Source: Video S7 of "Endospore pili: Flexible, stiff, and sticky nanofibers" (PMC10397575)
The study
The authors use optical tweezers, video analysis and electron microscopy to examine spores of Bacillus paranthracis NVH 0075/95 (Bacillus cereus group). These spores carry two kinds of thin surface fibres, micrometres-long S-Enas and shorter L-Enas (hundreds of nm). Wild-type spores are compared with mutants lacking or over-producing fibres, or lacking the outer exosporium layer.

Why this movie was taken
It belongs to the tests of whether and how spores interact with each other in water. The strain is S++ L+, which makes more and longer S-Enas from a low-copy complementation plasmid and also has L-Enas. Single spores are caught with a 1064 nm laser trap and moved relative to other spores. Single-panel bright-field view, 60x water-immersion objective, no fluorescent marker; the fibres are only nanometres wide. Which object is in the trap is not labelled. No clock or scale bar is printed; frame interval and pixel size are not given.

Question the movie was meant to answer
When a spore is held or moved with the optical trap, how do other spores behave, and what are the distances between them?

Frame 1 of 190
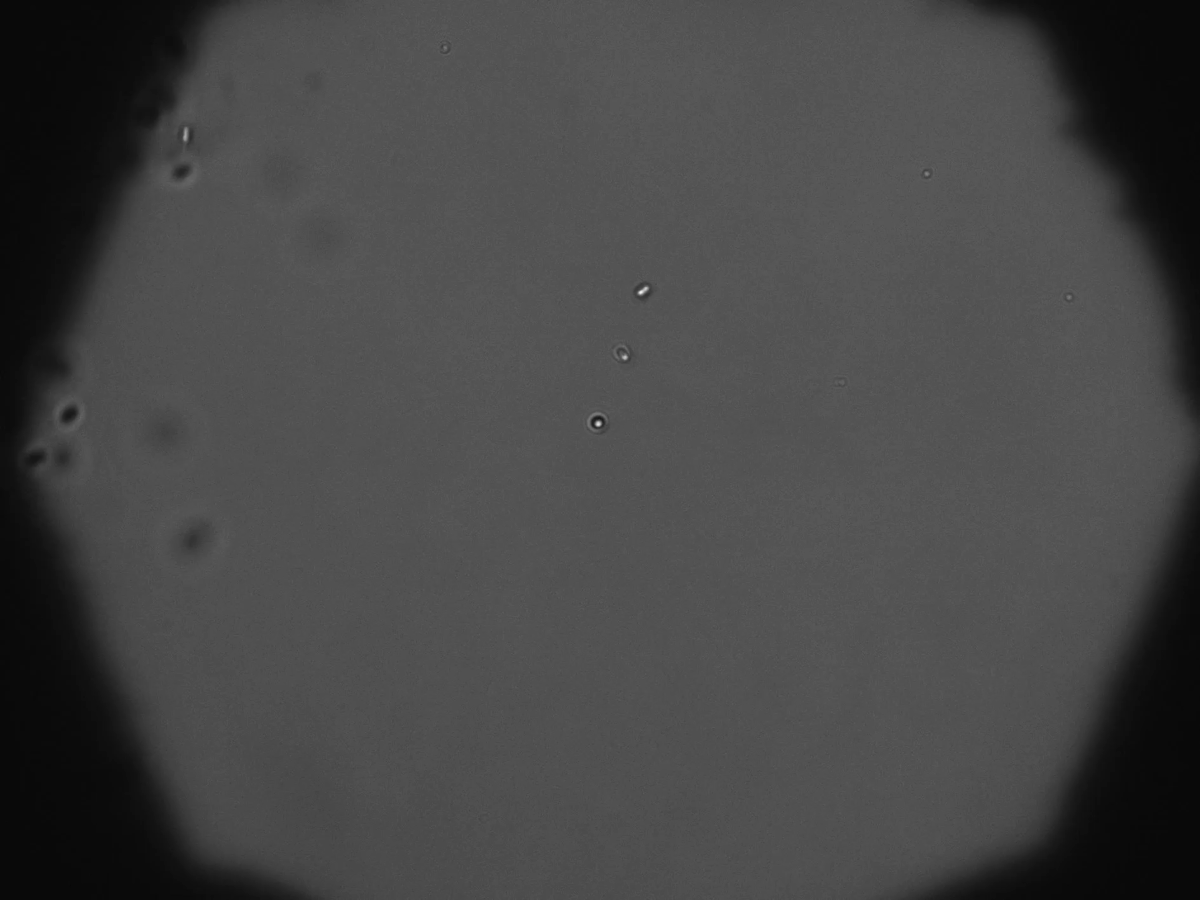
These are dormant *Bacillus paranthracis* endospores: each has a dehydrated core inside a cortex and protein coat, wrapped in a loose exosporium. The dense core and coat make spores refractile, so they stand out in bright field without a label. They have no flagella or active metabolism, so any movement must come from Brownian motion, flow, the laser, or a pull transmitted from a neighbour. From other work, Enas are very durable protein fibres that nevertheless bend easily (PMC8619143); this strain carries extra, longer S-Enas plus L-Enas, which could bridge spores across open water. The experiment tests for that link: if one spore is moved by the trap and another follows at a distance, something probably tethers them.

At the start, the spores are separate but not evenly scattered. Three form a loose row, spaced about four spore lengths apart, probably several micrometres and within plausible reach of long S-Enas, since one *B. cereus* strain has been reported with fibres of up to 6 µm (PMC8619143). One end member looks round, as if seen end-on. Near the field edge, a sharply focused spore lies about two spore lengths from a darker, defocused one, so the pair sits at different depths; other spores cluster nearby. Such spacing would suit fibre tethering, but chance or settling could also produce it. The fibres are too thin to see, and one frame cannot show which spore is trapped or linked.

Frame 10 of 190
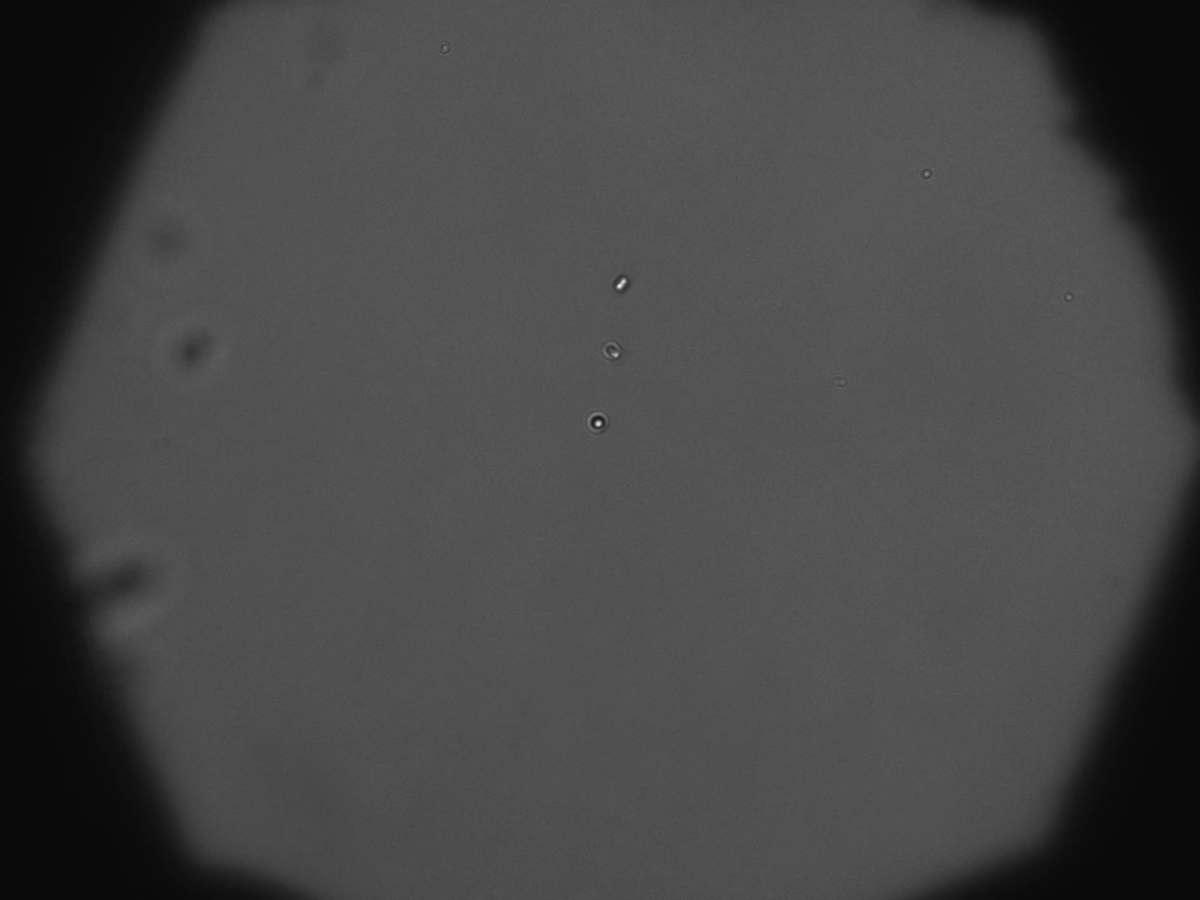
The spores in the row are mechanically linked: one is held in the trap while the other two trail from it in moving water. The round spore stays put as the background spores sweep past in one direction, keeping their mutual spacing, as expected if they sit on glass moved with the stage. The background travels farther than the whole row is long, yet the two companions barely advance. They swing about the held spore into closer alignment with the relative flow, while their distances from it stay nearly constant at roughly four and eight spore lengths.

This identifies the round spore as probably the trapped one, standing end-on because elongated spores tend to align with a trapping beam. It also makes chance spacing, left open earlier, unlikely. Drag should carry free spores away, and the trap's grip normally reaches only about a micrometre. Ena fibres, probably long S-Enas, could therefore be taut tethers that transmit the pull yet let the chain pivot, though whether the far spore is linked through the middle one is unresolved.

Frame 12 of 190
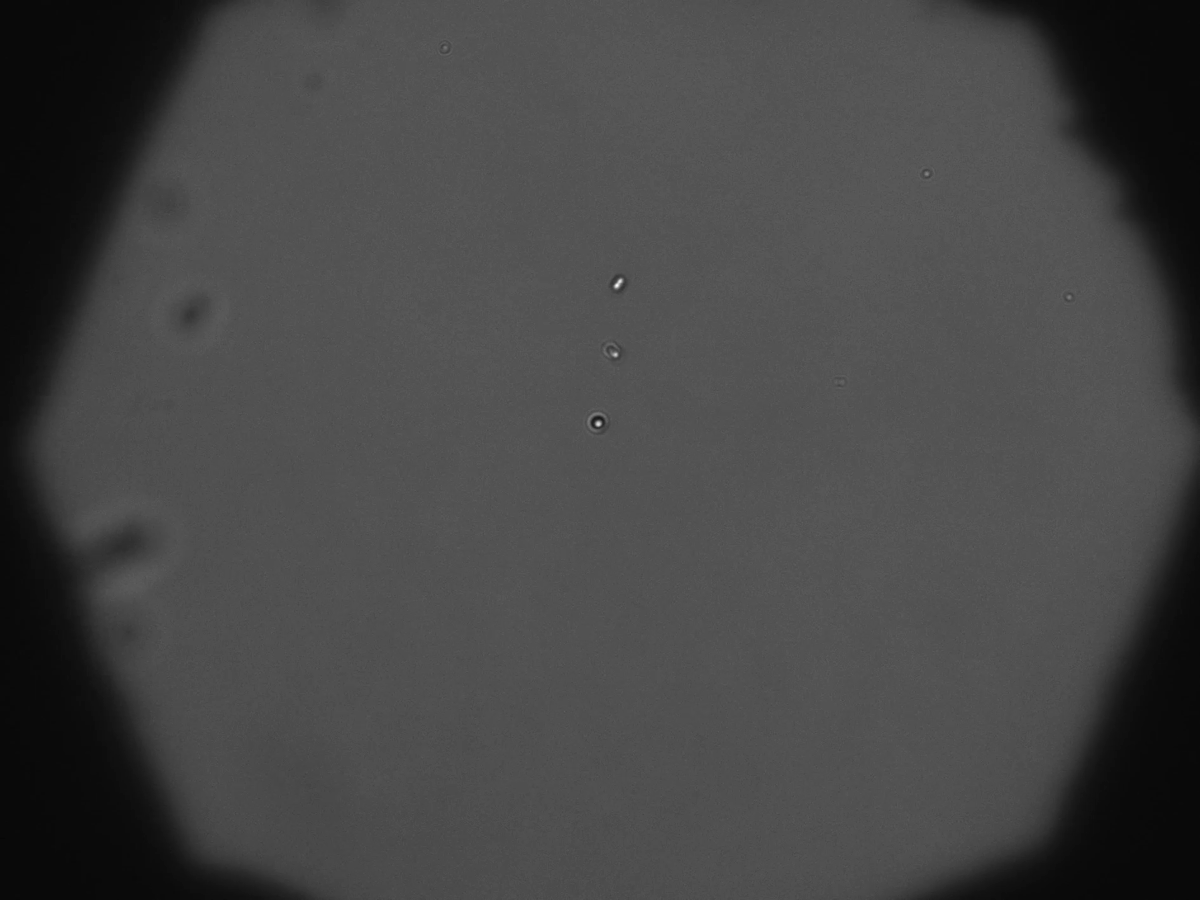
The tethered row holds against the flow at nearly fixed length while it keeps turning, so its links already look extended by the load. The background objects move downstream by about half the gap between neighbours in the row, yet neither companion slips measurably downstream of the held spore, and both gaps stay near four spore lengths. The background covers about twice the distance in the second step, but unequal time between frames could produce that as easily as a faster flow, so it cannot be read as a rise in drag.

A link that was slack, or slipping at its attachment, should have paid out as the water passed. Holding its length fits S-Enas or another lasting bridge, though a gap this small in time cannot exclude stretch below what the image resolves. The far spore continues its sideways swing toward the flow line, by more than its usual frame-to-frame jitter, while the middle spore hardly shifts. The far spore also keeps its long axis tilted to the row, perhaps because its fibre attaches away from the spore's pole.

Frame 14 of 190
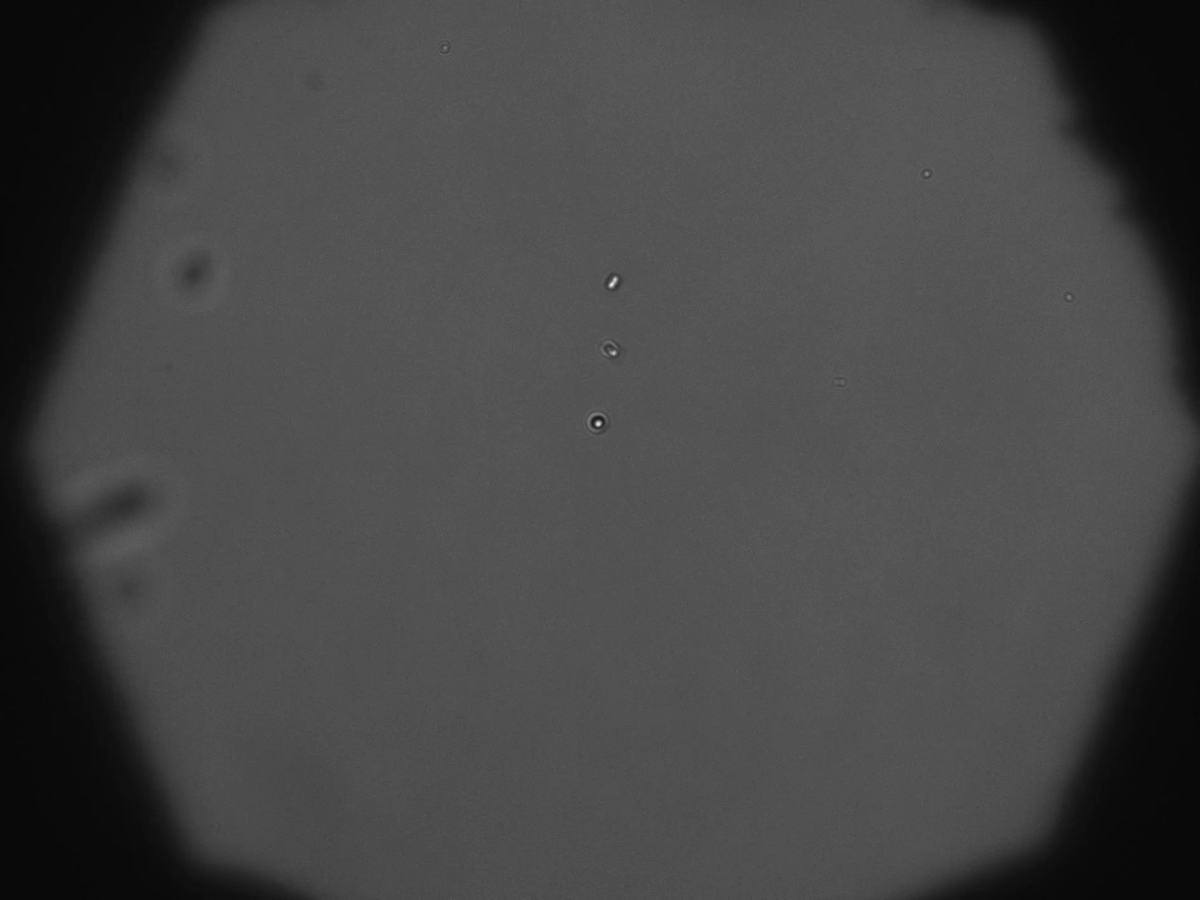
The tethered row keeps swinging into line with the flow, pivoting about the held spore without lengthening. The background objects travel a little over half a neighbour gap downstream, while the far spore moves sideways in the same direction as before, and the middle spore follows more weakly. Because this drift persists in one direction and exceeds the frame-to-frame jitter, alignment by drag is now the better explanation than Brownian motion. Both companions keep their distances from the held spore to within what the image can resolve, as expected for a link held extended by its load yet free to turn where it meets a spore, perhaps through flexible fibre attachments.

The background again covers about twice the distance in the second half, and the row again shows no response, so uneven frame timing or stepped stage motion probably explains that pattern. The middle spore still sits slightly off the line joining the outer two, so separate fibres to each companion remain as plausible as a serial chain.

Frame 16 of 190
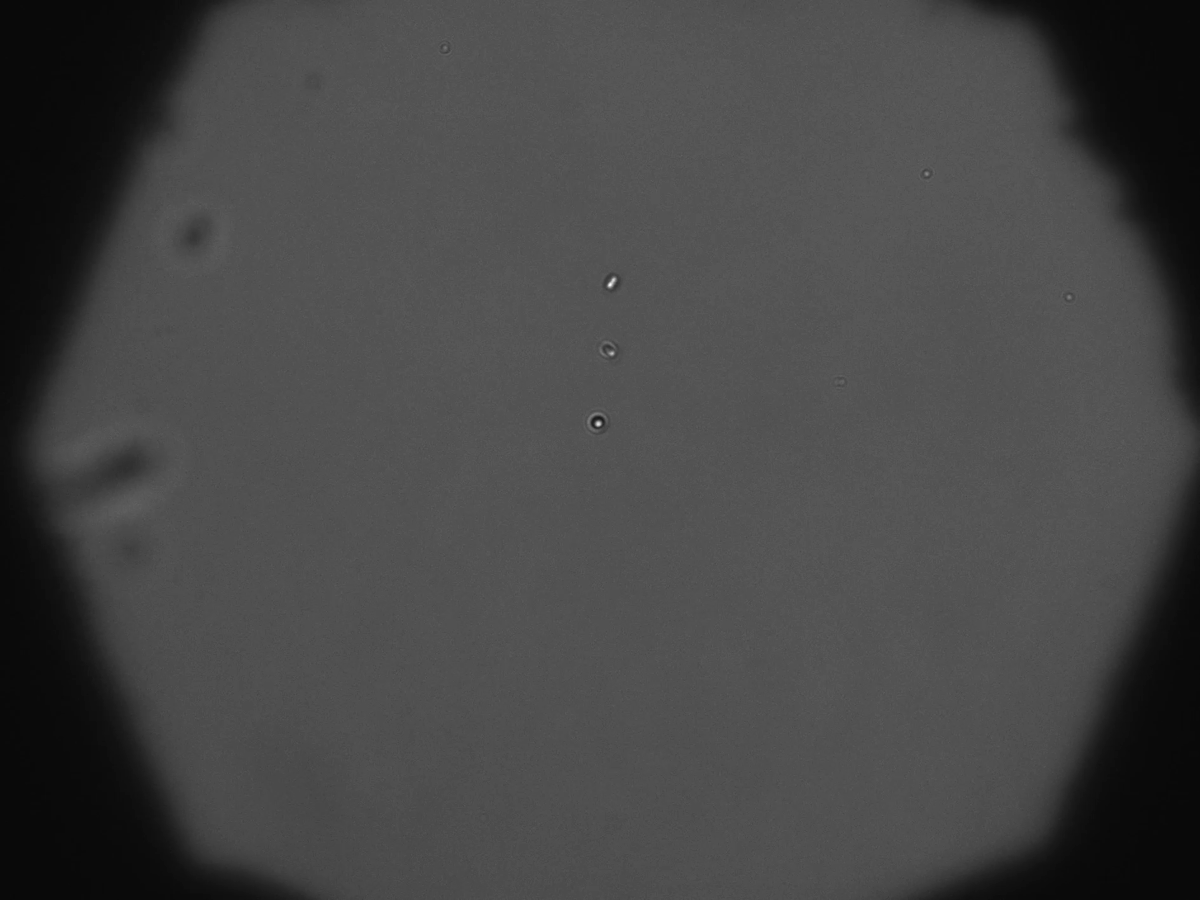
The tethered row remains under steady drag, and the trap probably bears the load of all three spores. The background objects move downstream by about half a neighbour gap, yet the held spore stays put and both companions keep their distances from it. If the fibres pass the companions' drag to the held spore, that combined pull is too weak to displace it visibly, let alone pull it out of the trap.

The background now travels farther in the first half than the second, reversing the earlier pattern, so its motion or the frame timing is uneven. The row shows no matching stretch or recoil. Both companions creep slightly sideways in the earlier direction, near the limit of resolution, which weakly supports continued alignment with the flow.

The middle spore remains off the line joining the others. Tension should tend to straighten a freely hinged serial chain, so this small kink may reflect separate fibres, off-centre attachments or incomplete alignment.

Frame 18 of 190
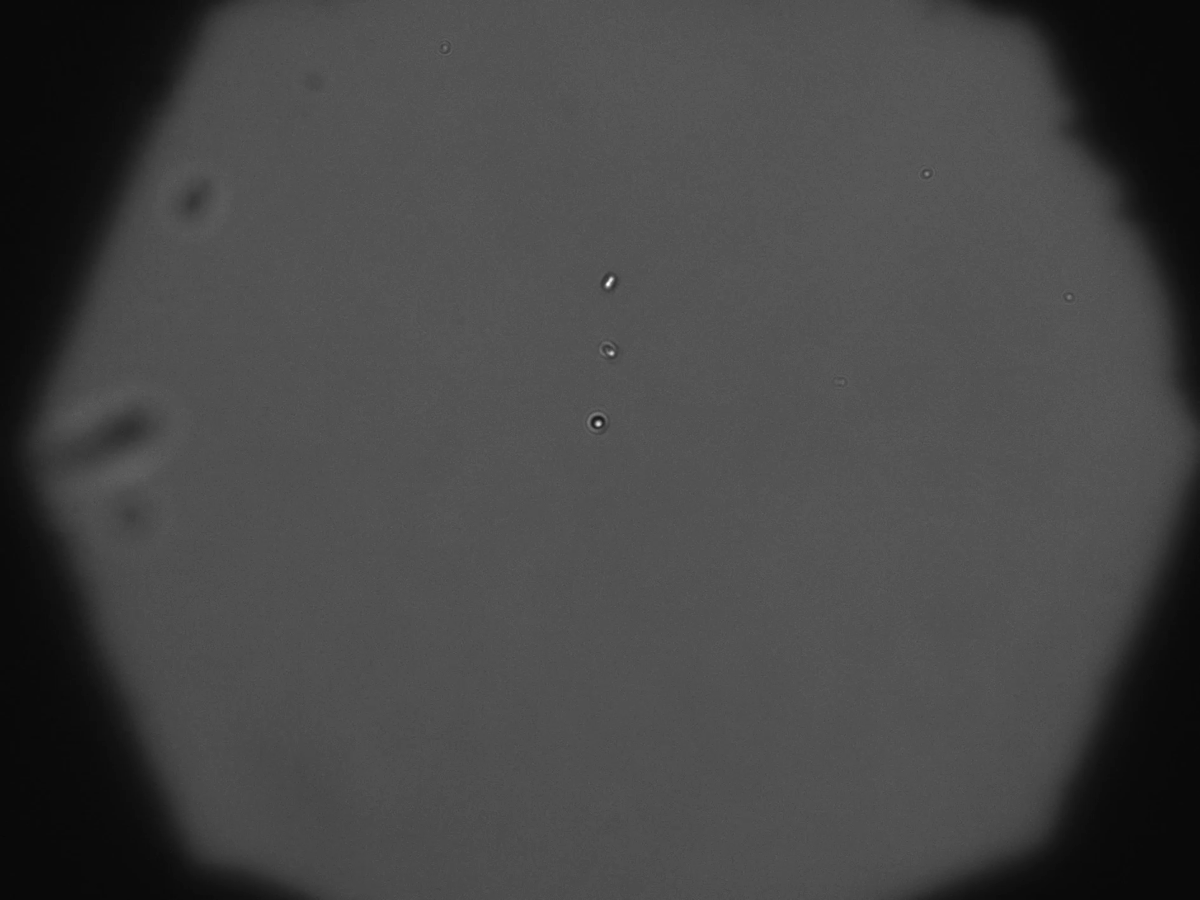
The tethered row stays anchored to the held spore under continued drag, and its links still show no measurable lengthening. Background objects move downstream by about half a neighbour gap, mostly in the second half, but the row shows no matching stretch or recoil. The far spore again edges toward alignment with the flow, by an amount near the limit of resolution, while the middle spore barely shifts sideways. The slight kink therefore persists, which still permits separate or off-centre fibre attachments without distinguishing between them.

The middle spore's bright spot becomes stronger on one side, so it may be rocking or tilting in depth while its distance from the held spore holds. A tether that fixes distance but leaves rotation partly free would allow this, though a small focus change could look similar.

The background includes a strongly defocused body several times longer than a spore, perhaps a vegetative cell, moving together with spore-sized objects. Their shared motion suits material resting on the glass. They show relative motion but cannot give the water speed at the row.

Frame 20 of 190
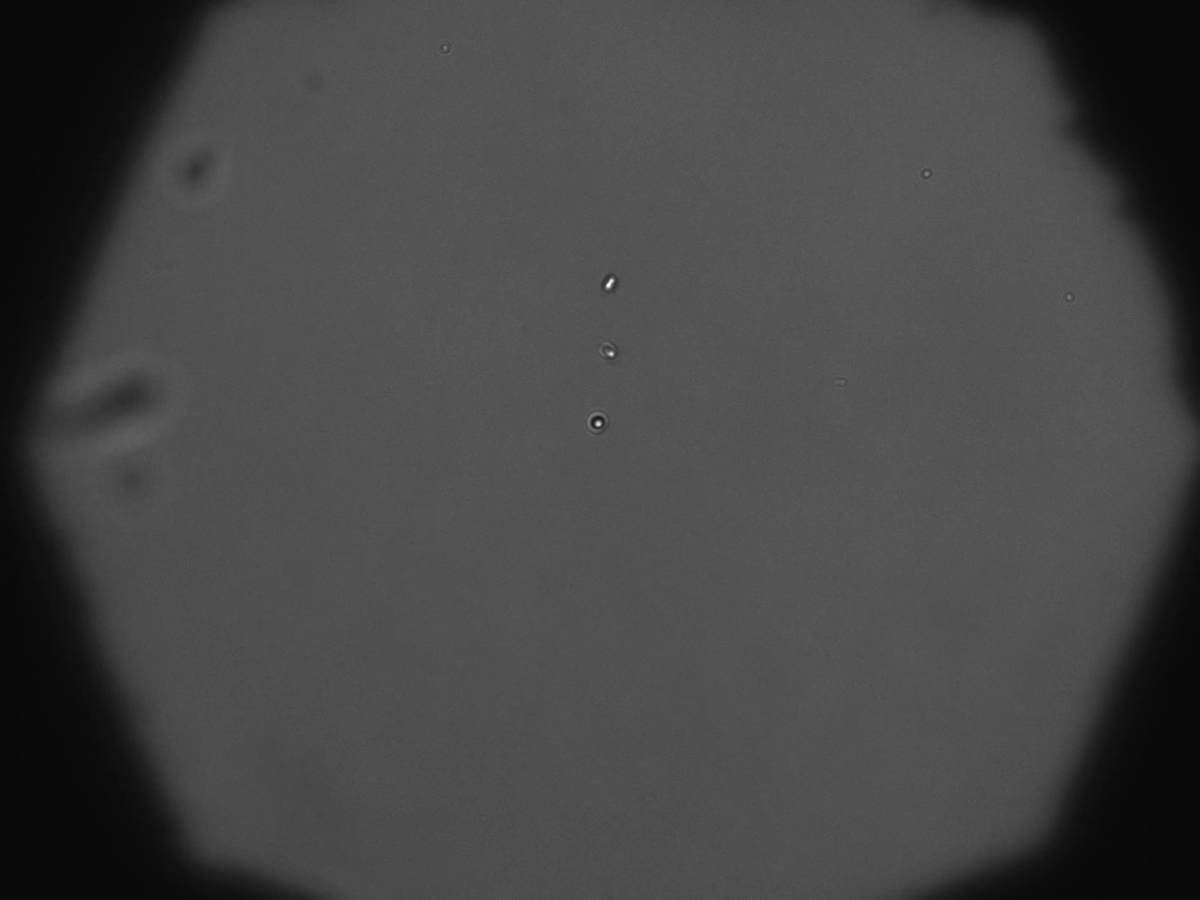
The tethered row has probably settled close to a steady balance, with fibre tension offsetting drag on the two companions. Background objects move another half a neighbour gap downstream, this time more evenly, but the companions keep their distances from the held spore to within what the image resolves. The far spore, if anything, sits very slightly closer to it, the opposite of what a slipping or stretching tether would give.

The sideways swing is no longer detectable. The line from the held spore to the far spore now runs roughly parallel to the background's path, so drag has little sideways component left to turn it. That weakens incomplete alignment as the reason for the kink: the middle spore remains off that line, which slightly favours off-centre attachments or separate fibres. The middle spore's one-sided bright spot persists, consistent with a tilt held by its attachment rather than rapid rocking, though focus could still contribute.

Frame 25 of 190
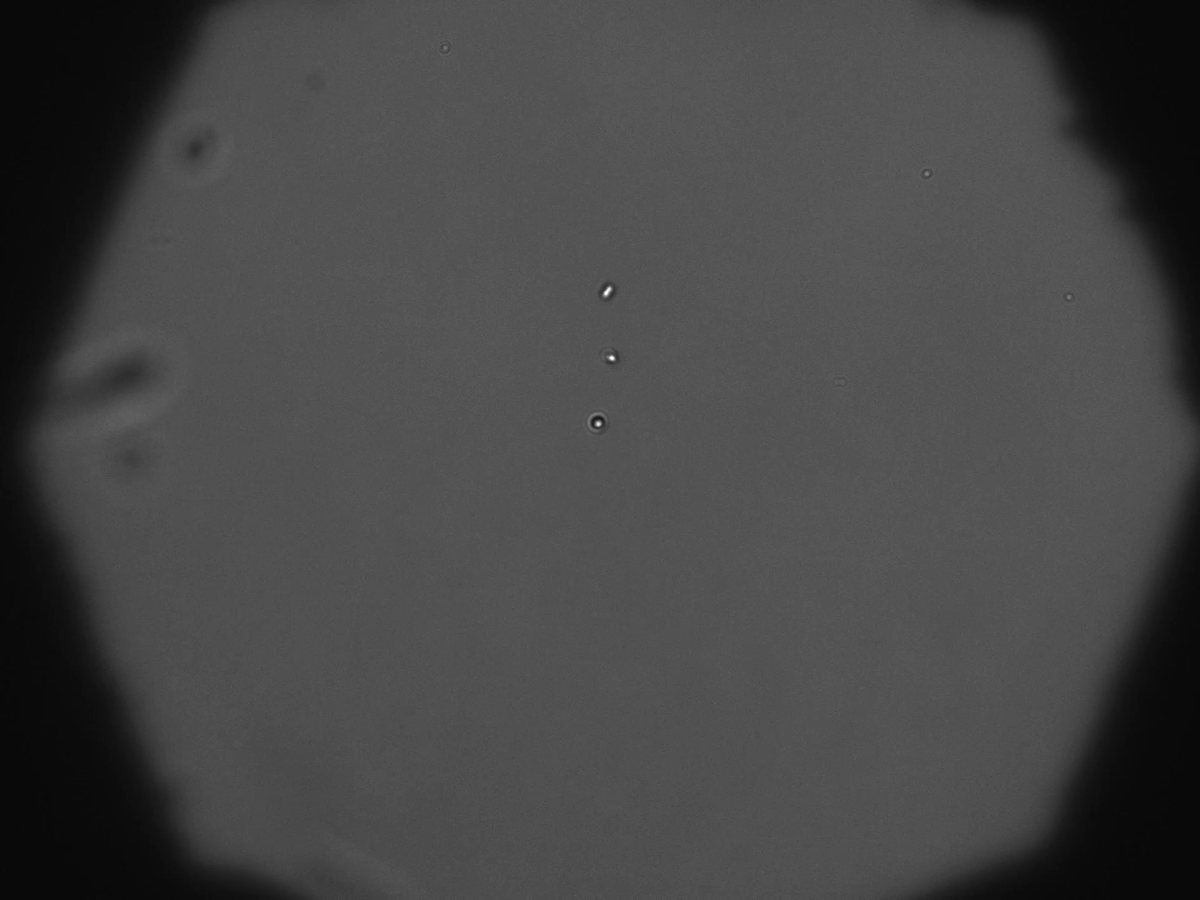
The drag pulling on the row has largely gone, and the companions now relax back toward the held spore. Background objects cover most of their last short distance at the start, then nearly stop, while both companions creep upstream over the whole interval. The held-to-far distance falls by about 6%; the held-to-middle gap shortens by roughly 7–8%, and the middle-to-far gap by only about 2–4%. The larger change in the first link favours a serial chain, because there the link nearest the trap carries both spores' drag and should relax most. It is not decisive, since the far spore also retreats somewhat farther than the middle one. The kink widens as the load falls, as expected if tension had been holding the row straighter.

The slow return suggests a relaxation damped by water: bent fibres and attachments springing back, or thermal motion folding a loosened link, rather than shortening of the protein itself. The middle spore comes into sharper focus, so depth may contribute to its apparent shift. The far spore stays compact and well imaged, so tilting of the whole row is unlikely to explain all the shortening. The constant length seen under flow therefore probably reflected links held extended by steady load.

